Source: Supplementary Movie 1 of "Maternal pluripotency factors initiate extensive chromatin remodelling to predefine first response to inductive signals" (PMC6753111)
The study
The authors ask how maternally supplied transcription factors in the frog Xenopus tropicalis affect chromatin, zygotic gene activation and the early embryo's response to inductive signals. They block translation of maternal transcripts by injecting antisense morpholinos at the 1- to 4-cell stage.

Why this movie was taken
It is part of the description of the morphology of loss-of-function (LOF) embryos. It is a greyscale time-lapse of whole embryos, with no fluorescent marker named. Columns, left to right: mPouV LOF (morpholinos against Pou5f3.2 and Pou5f3.3), mPouV/Sox3 LOF (the same plus a Sox3 morpholino), and control (probably uninjected; the label says only "control"). Top row: vegetal view; bottom row: animal view, as labelled. The printed clock runs from 00:00 to 15:55 h; with 192 frames this is about 5 min per frame. Time zero is the start of the clock; its developmental stage is not stated. Scale bar 0.5 mm.

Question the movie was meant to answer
How do the surface and overall shape of embryos in the three conditions change over this period, and do the conditions differ?

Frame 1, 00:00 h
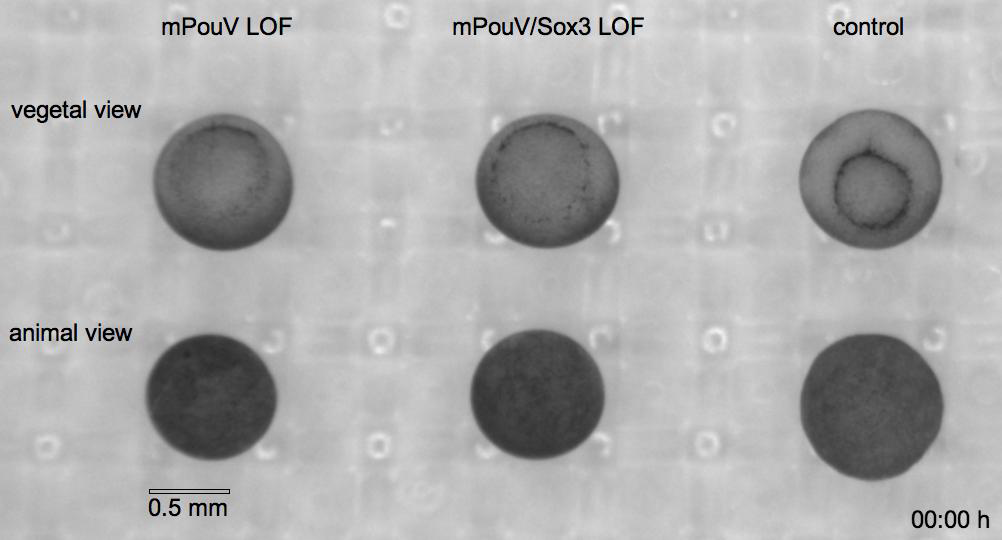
These are whole *Xenopus tropicalis* embryos in mid-gastrulation, when mesoderm and endoderm move inside and ectoderm spreads to cover the outside. At the blastopore, bottle cells constrict their apices and concentrate pigment into a dark line. The marginal zone around it is known to close this ring over the yolky vegetal cells (the yolk plug) by convergent thickening on all sides, then by convergent extension of the involuted dorsal tissue (PMC9064293). Maternal Pou5f3 and Sox3 are known to act as top-level activators of the frog zygotic genome (PMC10569791), and their zebrafish relatives open chromatin (PMC6986763). Blocking their translation tests whether these movements, and the axis they build, depend on that early preparation.

The control already has a complete, sharply pigmented blastopore around a yolk plug about half the embryo's width. The plug lies off-centre, and the wider covered side, with a short midline notch, is probably dorsal. Both LOF embryos have a much wider ring, about 70% of their width: a faint arc, probably the dorsal lip, and only scattered pigment elsewhere, slightly more distinct in mPouV/Sox3 LOF. If the embryos are age-matched, LOF gastrulation is already delayed, through late or weak lip formation, slow involution or both. From the animal side, all three show a smooth, continuous pigmented ectoderm, so no gross surface defect is evident there yet.

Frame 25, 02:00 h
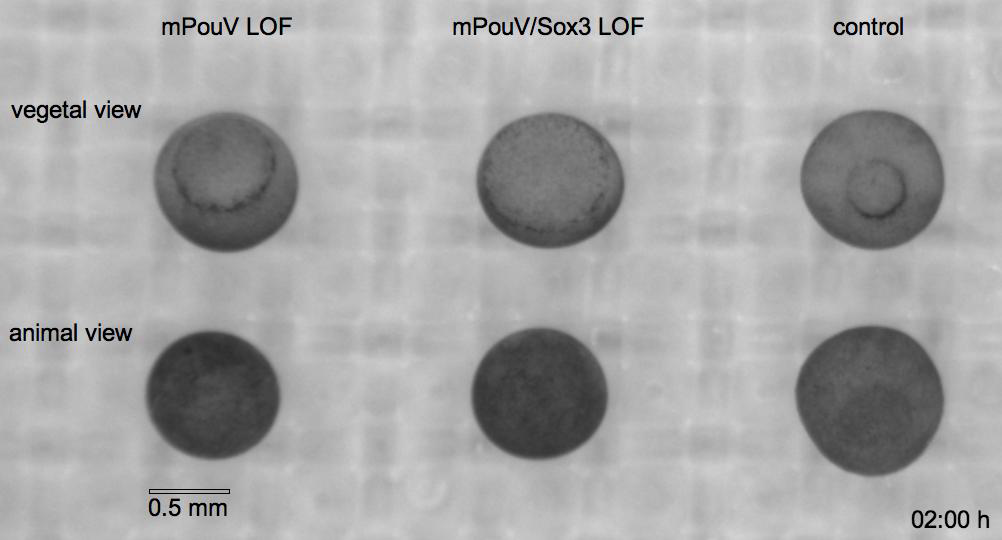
The control keeps closing its blastopore: the exposed yolk plug shrinks from about half to about 40% of the embryo's width, and the dorsal notch smooths out. This fits continued involution and convergence, with ectoderm spreading vegetally. Its pigment line also fades on the presumed dorsal side, probably as bottle cells move inside or relax.

The mPouV LOF embryo concentrates pigment into a continuous lip opposite the first arc, so cells there can still constrict their apices, but late. The ring does not narrow: it stays near two-thirds of the embryo's width while the first arc fades and shifts out toward the margin, so lip formation and tissue convergence are unequally affected. In mPouV/Sox3 LOF the same outward shift goes further, on all sides, leaving most of the visible face as exposed vegetal surface. Both LOF marginal zones may be converging too weakly to hold the yolk in, and losing Sox3 as well may weaken them more, though tilt or vegetal flattening could contribute.

In animal view, the control develops a darker central area beside a paler zone, perhaps from internal tissue moving beneath the ectoderm. Both LOF ectoderms remain intact.

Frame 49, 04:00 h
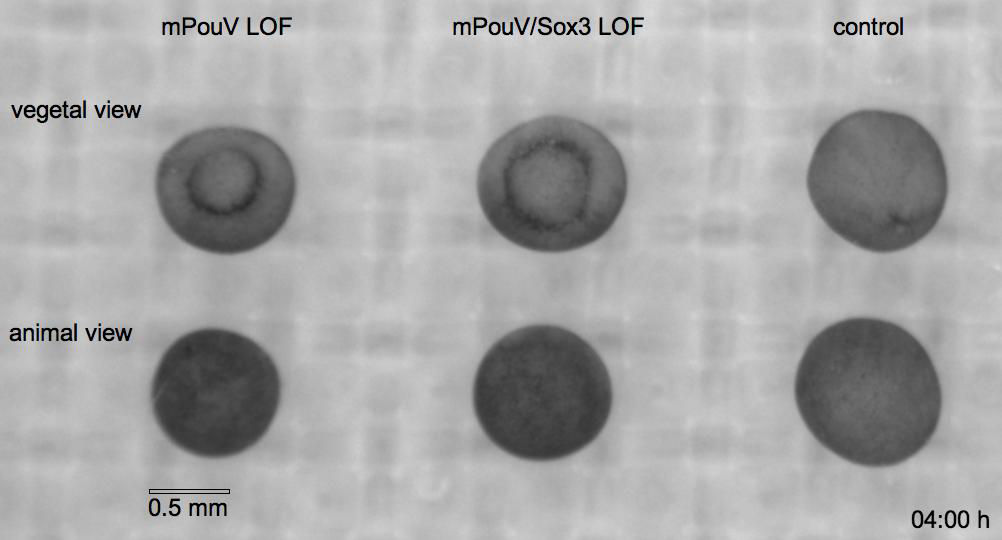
The control finishes gastrulation. Its blastopore shuts to a small pigmented pucker by about 03:40, with faint streaks running away from it across the presumed dorsal surface, probably cells aligning along the future neural plate. At the animal pole its dark area shrinks and disappears by about 03:20. This supports internal tissue spreading beneath the ectoderm: mesendoderm probably now underlies the whole roof as the blastocoel is displaced. Neither LOF embryo shows this clearing.

Both LOF blastopores narrow in a sudden step. Between 02:55 and 03:00 the mPouV LOF ring drops from about 68% to 58% of the embryo's width as the dorsal margin tucks in; it reaches 46% by 04:00, where the control stood around 01:00. In mPouV/Sox3 LOF the boundary lies at the embryo's outline until 03:00, then within five minutes pulls in on all sides to a ragged ring two-thirds of the width, and 57% by 04:00. Inward movement on every side is hard to explain by tilt. Marginal tissue converging below the equator is known to push yolk inside, but nearer the equator would push it out (PMC9064293), so each LOF margin perhaps slipped past its widest point and snapped vegetally; release of an outside constraint could also do this. Closure is so far delayed rather than abolished, more so when Sox3 is also lost.

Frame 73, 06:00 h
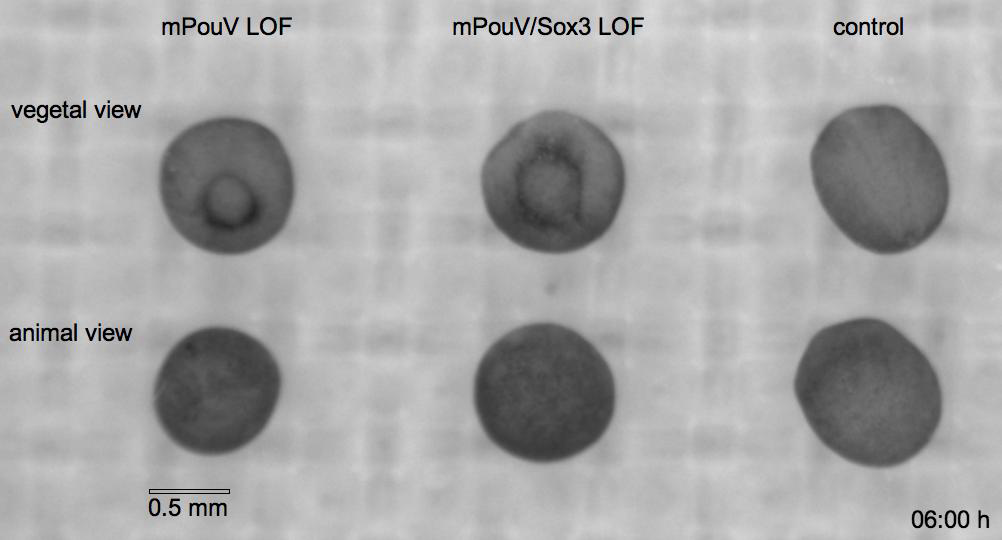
The control moves from gastrulation into building the axis: its dorsal side, nearly round at 04:00, becomes a clear oval by 06:00. Fine surface streaks run along the long axis toward the closed blastopore, now at the posterior edge. In *Xenopus*, notochord and neural cells intercalate toward the midline and lengthen the axis, and this is probably what drives the shape change here. The animal-view control also becomes more angular at one end, perhaps as the early neural plate forms.

The mPouV LOF embryo keeps closing steadily, its ring narrowing from about 46% to 36% of the embryo's width. The ring becomes off-centre as one side fades and the other stays dark, much like the control before 02:00. Some dorsal–ventral difference in tissue movement therefore probably persists, although tilt could add to the shift.

The mPouV/Sox3 LOF ring also shrinks, from about 57% to 45%, but stays broad, ragged and nearly central, with pigment streaks radiating outward. Ventralized frog embryos, which lack convergent extension, are known to close their blastopores late and symmetrically by convergent thickening alone (PMC9064293), so this embryo may be relying mainly on that force. Neither LOF embryo elongates yet, which could still reflect delay.

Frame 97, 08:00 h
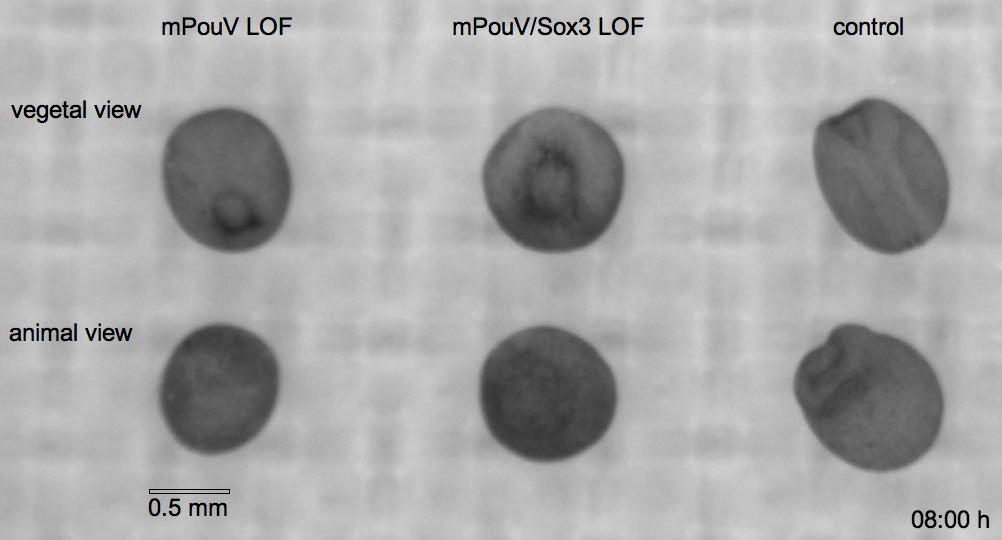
The control is now neurulating: its neural plate bends and its folds rise, beginning at the head. From about 07:00, pigment deepens into a wedge at the anterior end, probably because neural plate cells constrict their apices and concentrate cortical pigment there. By 07:20–08:00, paired lines run back toward the closed blastopore, probably marking the folds and the plate narrowing between them by continued convergent extension. The animal-view control agrees, as its angular end becomes a raised anterior ridge beside a dark band, supporting the earlier neural-plate reading.

The mPouV LOF embryo keeps closing, its ring shrinking from about 36% to 30% of the embryo's width and approaching the margin. The embryo also becomes slightly oval, so some axial extension may be starting late, though tilt could contribute.

In mPouV/Sox3 LOF, the ring narrows from about 45% to 34%, but the embryo stays round. Pigment now piles up on one side of the ring while a pale crescent curves round the other, so this embryo keeps some polarity around its blastopore, though the side cannot be named. A faint dark patch appears in its animal ectoderm, perhaps from internal tissue shifting beneath. Neither LOF embryo shows neural folds.

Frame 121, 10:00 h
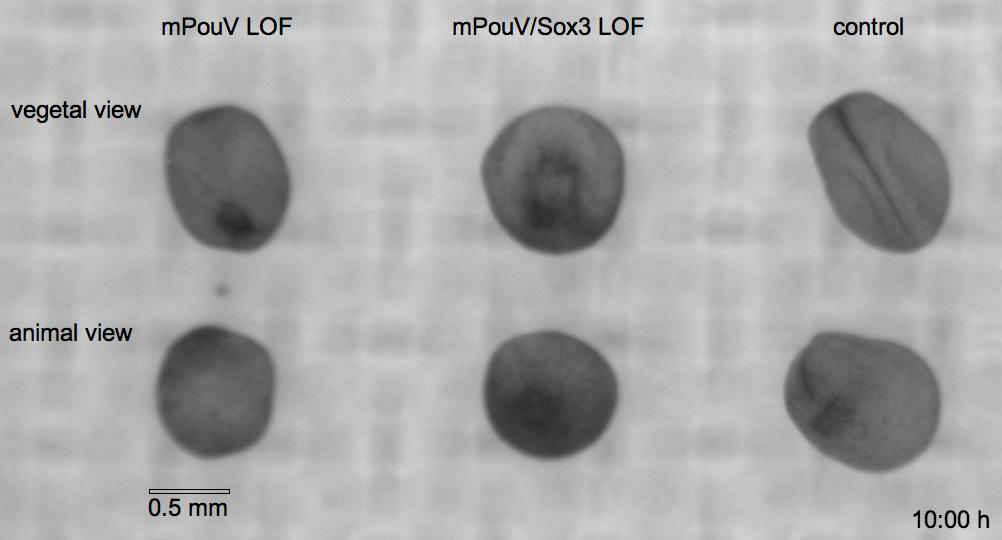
The control brings its neural folds together. They converge along the trunk from 08:20, meeting in a dark midline line by about 08:50, and the pigmented wedge at the head narrows into the same line by about 09:20. In the animal-view control, the rounded open plate at the head narrows to a slit by 09:40, so the brain region closes after much of the trunk. Apical constriction probably bends the plate while continued intercalation narrows it; fusion is not resolved. The dark band just beyond the anterior ridge condenses into a compact patch, probably the cement gland primordium, whose cells are known to elongate and concentrate pigment apically.

The mPouV LOF embryo all but closes its blastopore: its yolk plug disappears into a dense pigment spot by 10:00, about six hours after the control. It remains only slightly oval and forms no neural folds, but pigment begins to deepen at the end opposite the blastopore. Its animal-view counterpart shifts at about 09:15–09:30, bringing a darkly pigmented end into view.

The mPouV/Sox3 LOF ring stalls at about a third of the embryo's width, its pigment heaped further on one side, and the embryo stays round. Its animal dark patch contracts and deepens as a paler zone spreads, perhaps a delayed version of the control's at 02:00, though local pigment concentration could also explain it.

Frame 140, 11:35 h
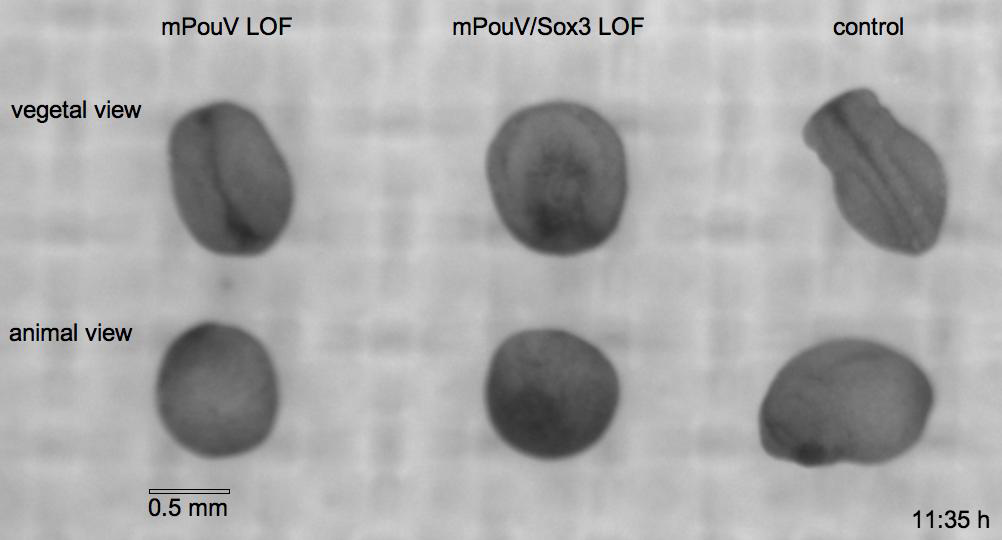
The mPouV LOF embryo now begins a late, weak version of neurulation. From about 10:20 a faint line grows forward from the closed blastopore, while pigment at the opposite end condenses into a spot, much as the control's anterior wedge formed. By 11:35 the line joins the two, and the embryo stays modestly oval. This is probably a neural groove, where cells constrict their apices and concentrate pigment, and it supports delay over outright loss of neural morphogenesis, although well-raised paired folds are not evident. The line appears within about an hour of blastopore closure. The control took more than three hours to raise folds and about five to form its midline line, so neural bending is probably not timed by closure alone.

The control shapes its head and trunk: its anterior end narrows into a distinct head with a waist behind it, and the cement gland primordium becomes compact and dark. Its trunk loses about a tenth of its width between 11:20 and 11:40 without lengthening, too abruptly for intercalation alone, so it probably tips or settles. The animal-view control likewise rolls onto its side around 10:30–10:50.

The mPouV/Sox3 LOF embryo remains nearly round, with a ragged, unclosed ring and no midline, so additional Sox3 loss deepens the axial defect.

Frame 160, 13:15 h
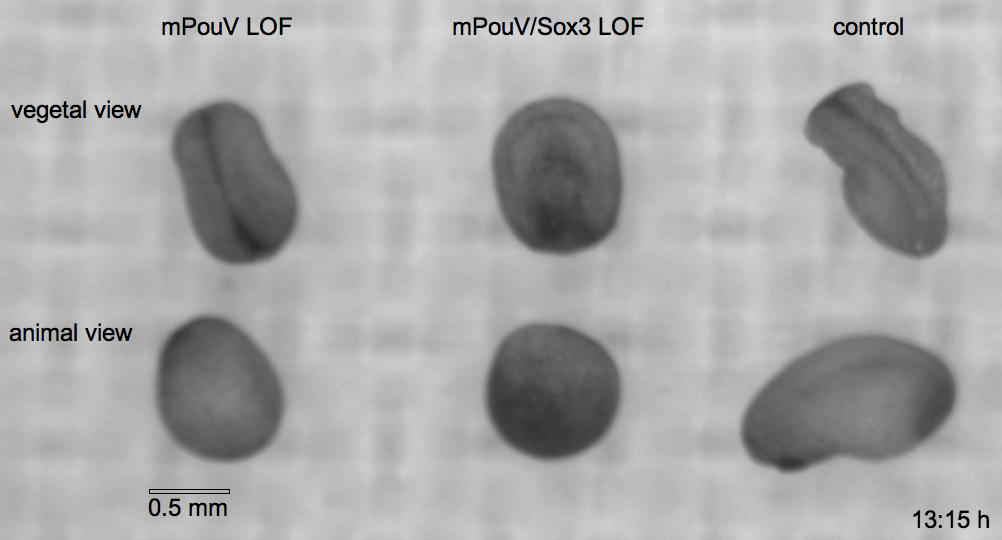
The control enters tailbud-like elongation. Its animal-view embryo, now seen nearly side-on, lengthens from about 1.15 to 1.4 mm with little change in height, fastest before about 12:25. The belly side becomes concave behind the cement gland primordium. Notochord and somites probably drive this by continued intercalation and stiffening, although early rolling adds to the apparent gain. A faint arc below the back probably marks the edge of this axial tissue. A dark posterior end appears from 11:50, which may be tailbud pigment or simply surface rolling into view.

The mPouV LOF embryo also extends its axis: it lengthens slightly, keeps its midline groove and develops a shallow waist. Its animal-view counterpart changes from round to egg-shaped, with a darkly pigmented end. This strengthens the case for delayed but working convergent extension, yet no compact cement gland appears.

The mPouV/Sox3 LOF embryo narrows by roughly 7% into a slight oval but does not lengthen, staying near 1.0 mm. Part of the narrowing comes in an abrupt shrinkage at 11:40–11:50 that also shortens the embryo, so settling or tilt explains some of it and convergent extension is not yet shown. Its ragged ring becomes less distinct, but no midline forms, and its animal view stays round.

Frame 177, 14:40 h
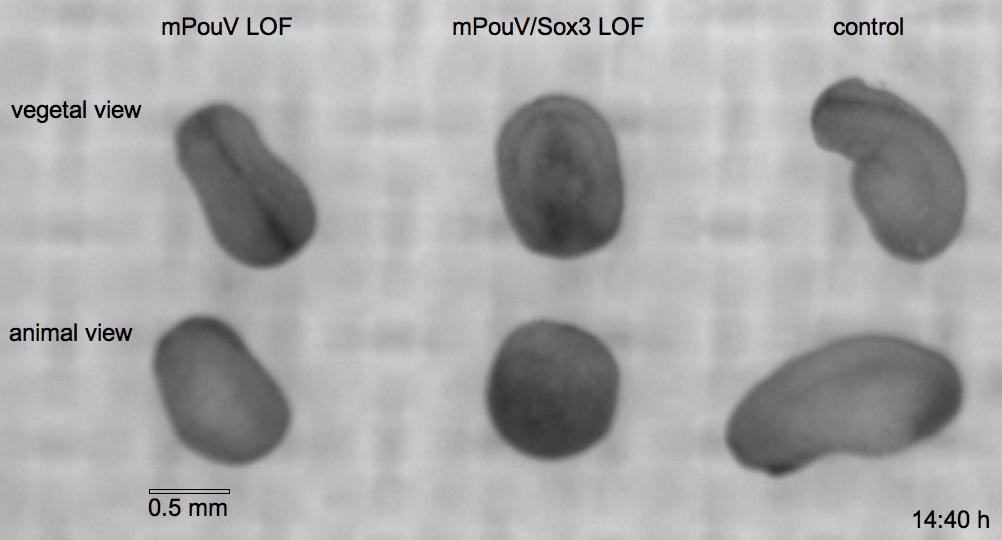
The control keeps building its tailbud-stage body: the embryo lying on its side lengthens steadily from about 1.4 to 1.55 mm while the belly stays concave, as expected if notochord and somites keep extending the back around the yolky gut. Its dark posterior end persists without further rolling, favouring real tail-region pigment over a rolling artefact. The vegetal-view control turns from back to side, exposing a curved profile, so its apparent bending is partly rotation.

The mPouV LOF embryos also extend steadily. The vegetal-view embryo deepens its waist, and its midline groove thins along the trunk but stays dark posteriorly, probably as the neural tissue draws together. The animal-view embryo lengthens and narrows from egg-shaped to oblong, which fits convergent extension better than swelling. Its dark end tightens into a broad crescent whose identity is unclear; neither embryo shows a compact cement gland like the control's.

The mPouV/Sox3 LOF embryo lengthens only a few percent, with no midline, and its animal-view counterpart stays round. This widening gap suggests that Sox3 supports much of the axial morphogenesis remaining without PouV.

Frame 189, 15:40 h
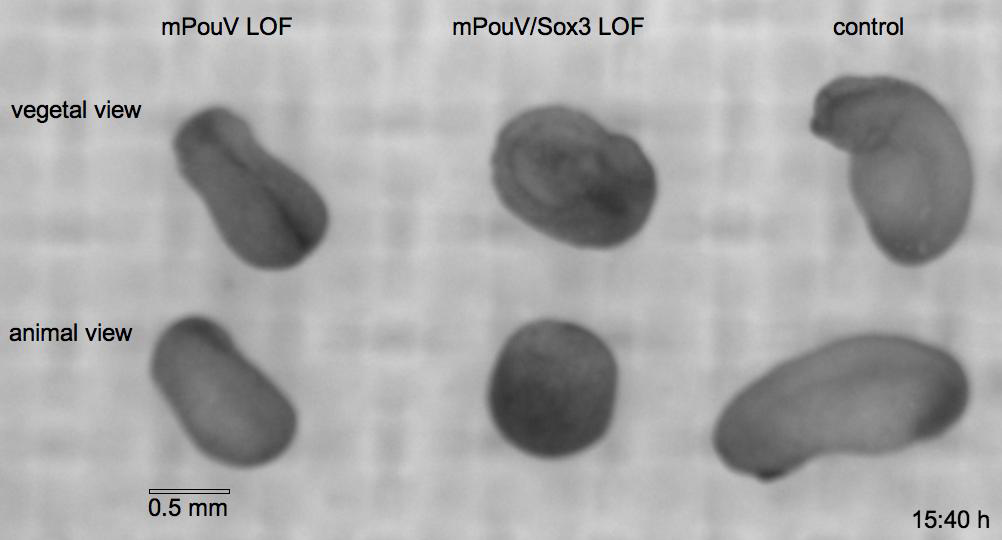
The mPouV/Sox3 LOF embryo still fails to build an organised axis. Seen vegetally, it turns within the plane, mostly after 15:20, and a blunt lobe swells beside its dark pigmented end from about 15:10. The lobe's indented edge suggests local deformation, perhaps yolky tissue bulging or late, one-sided axial extension, though rolling could bring a hidden contour into view. Concentric bands persist around the vegetal centre, with no continuous midline, and the animal-view embryo stays round. One-sided bulging is not coordinated elongation.

Both mPouV LOF embryos continue extending slowly. The vegetal-view embryo keeps its midline groove and waist, while the animal-view embryo narrows and gains a slight waist of its own just behind its dark crescent. By comparison with its sibling's waist this end is probably anterior, so the crescent could be late head pigment, though still no compact cement gland. The case for delayed convergent extension is strengthened.

The side-lying control lengthens from about 1.55 to 1.65 mm. The other control's head turns further into profile, showing a dark tip, probably its cement gland.

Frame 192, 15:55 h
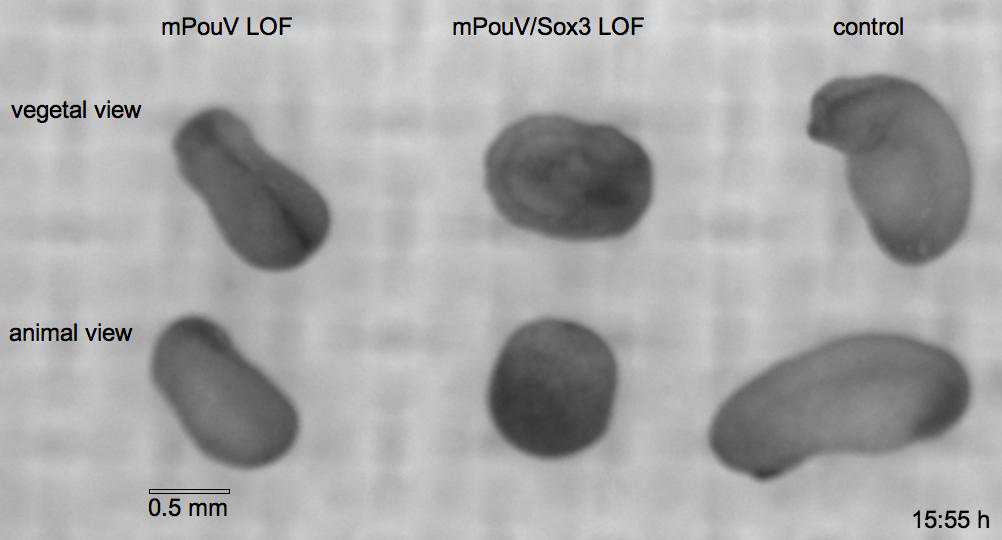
The mPouV/Sox3 LOF embryo, seen vegetally, mostly turns in this last quarter hour rather than building an axis. It rotates by about 20° until roughly 15:50 and then nearly stops, while its long dimension stays near 1.05 mm. The notch beside the lobe becomes shallower, which weakens the case for one-sided axial extension at 15:40 and favours a hidden contour rolling through view or yolky tissue relaxing. Its banded vegetal surface still has no midline, and the animal-view embryo remains round.

The controls and mPouV LOF embryos continue only slight elongation, about 1–2%, as expected if axial tissues keep extending slowly.

The conditions therefore end graded. The control has a head, cement gland and long trunk; mPouV LOF has a late, short axis with a groove but no compact cement gland; and mPouV/Sox3 LOF has neither midline nor coordinated elongation. Maternal Sox3 probably supports much of the morphogenesis left without PouV, perhaps by preserving some chromatin competence, which these surface views cannot test.

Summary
Gastrulation brings mesoderm and endoderm inside, and convergent extension with neural folding then builds a long body axis. Maternal Pou5f3 and Sox3 are known to be leading activators of the frog zygotic genome (PMC10569791), and the study asks whether they also prepare it for the inductive signals behind these movements. At 00:00 the control already has a sharp blastopore lip around a half-width yolk plug. It closes by about 03:40, becomes oval by 06:00, raises neural folds from about 07:00 and brings them together by 10:00. It then forms a head and probable cement gland, reaching about 1.7 mm in side view by 15:55. The mPouV LOF ring fails to narrow until a sudden step at about 03:00, closes only near 10:00, shows a midline groove from about 10:20 and the embryo extends into a shorter, waisted body of about 1.2 mm. The mPouV/Sox3 LOF embryo exposes most of its vegetal face, then pulls in a ragged ring within five minutes at 03:00–03:05. That ring stalls at about a third of the embryo's width. No midline forms, and the embryo ends as a blunt oval, about 1.4 times longer than wide, while its animal-view counterpart stays nearly round.

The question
Yes, the conditions differ, and for surface and shape the movie answers this clearly. At 00:00 only the control has a complete, sharp blastopore. At 06:00 it is elongating while both LOF embryos are still closing. At 10:00 its neural folds have met along the trunk, mPouV LOF has just closed its blastopore, and mPouV/Sox3 LOF remains open and round. At 14:40 and 15:55 the severity is graded: long control, short grooved mPouV LOF, blunt double LOF without a midline. In *X. laevis* the same grading was reported, with the triple knockdown failing to close its blastopore (PMC10569791). The cause is only partly addressed: there is one embryo per view and condition, tilt, settling and rolling affect outlines, and Sox3-only, control-morpholino and rescue embryos are absent. Chromatin and transcription are not visible.

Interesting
First, the mPouV LOF groove appears within an hour of blastopore closure, against more than three hours to first folds and about five to a midline line in the control. Neural bending may follow a clock partly independent of gastrulation. Confidence is moderate, as closure and groove onset are judged by eye. More embryos, with timed *sox2* staining, would test it.

Second, both LOF rings move inward in one abrupt step near 03:00, after hours of standing still or widening; in the double LOF the edge moves in on all sides, which tilt does not explain. The marginal zone may have been held near the equator, where convergence is thought to push yolk out rather than in (PMC9064293), until it slipped past. Later closure is nearly central, as in ventralized embryos that close by convergent thickening alone, although pigment piles up on one side. Confidence is low to moderate, because release of an outside constraint could also produce a step. Faster imaging of membranes and myosin, with the vitelline membrane removed beforehand, would distinguish these.

Third, mPouV LOF forms a groove but no visible compact cement gland, only a broad dark crescent at one end of the animal-view embryo. Anterior ectoderm may be more sensitive to PouV loss than midline morphogenesis, or simply later still. Confidence is low, since the gland could be hidden underneath or the crescent could be its late precursor. Filming longer, *ag1* and *otx2* staining, and rescue with morpholino-resistant Pou5f3 mRNA would separate these possibilities.

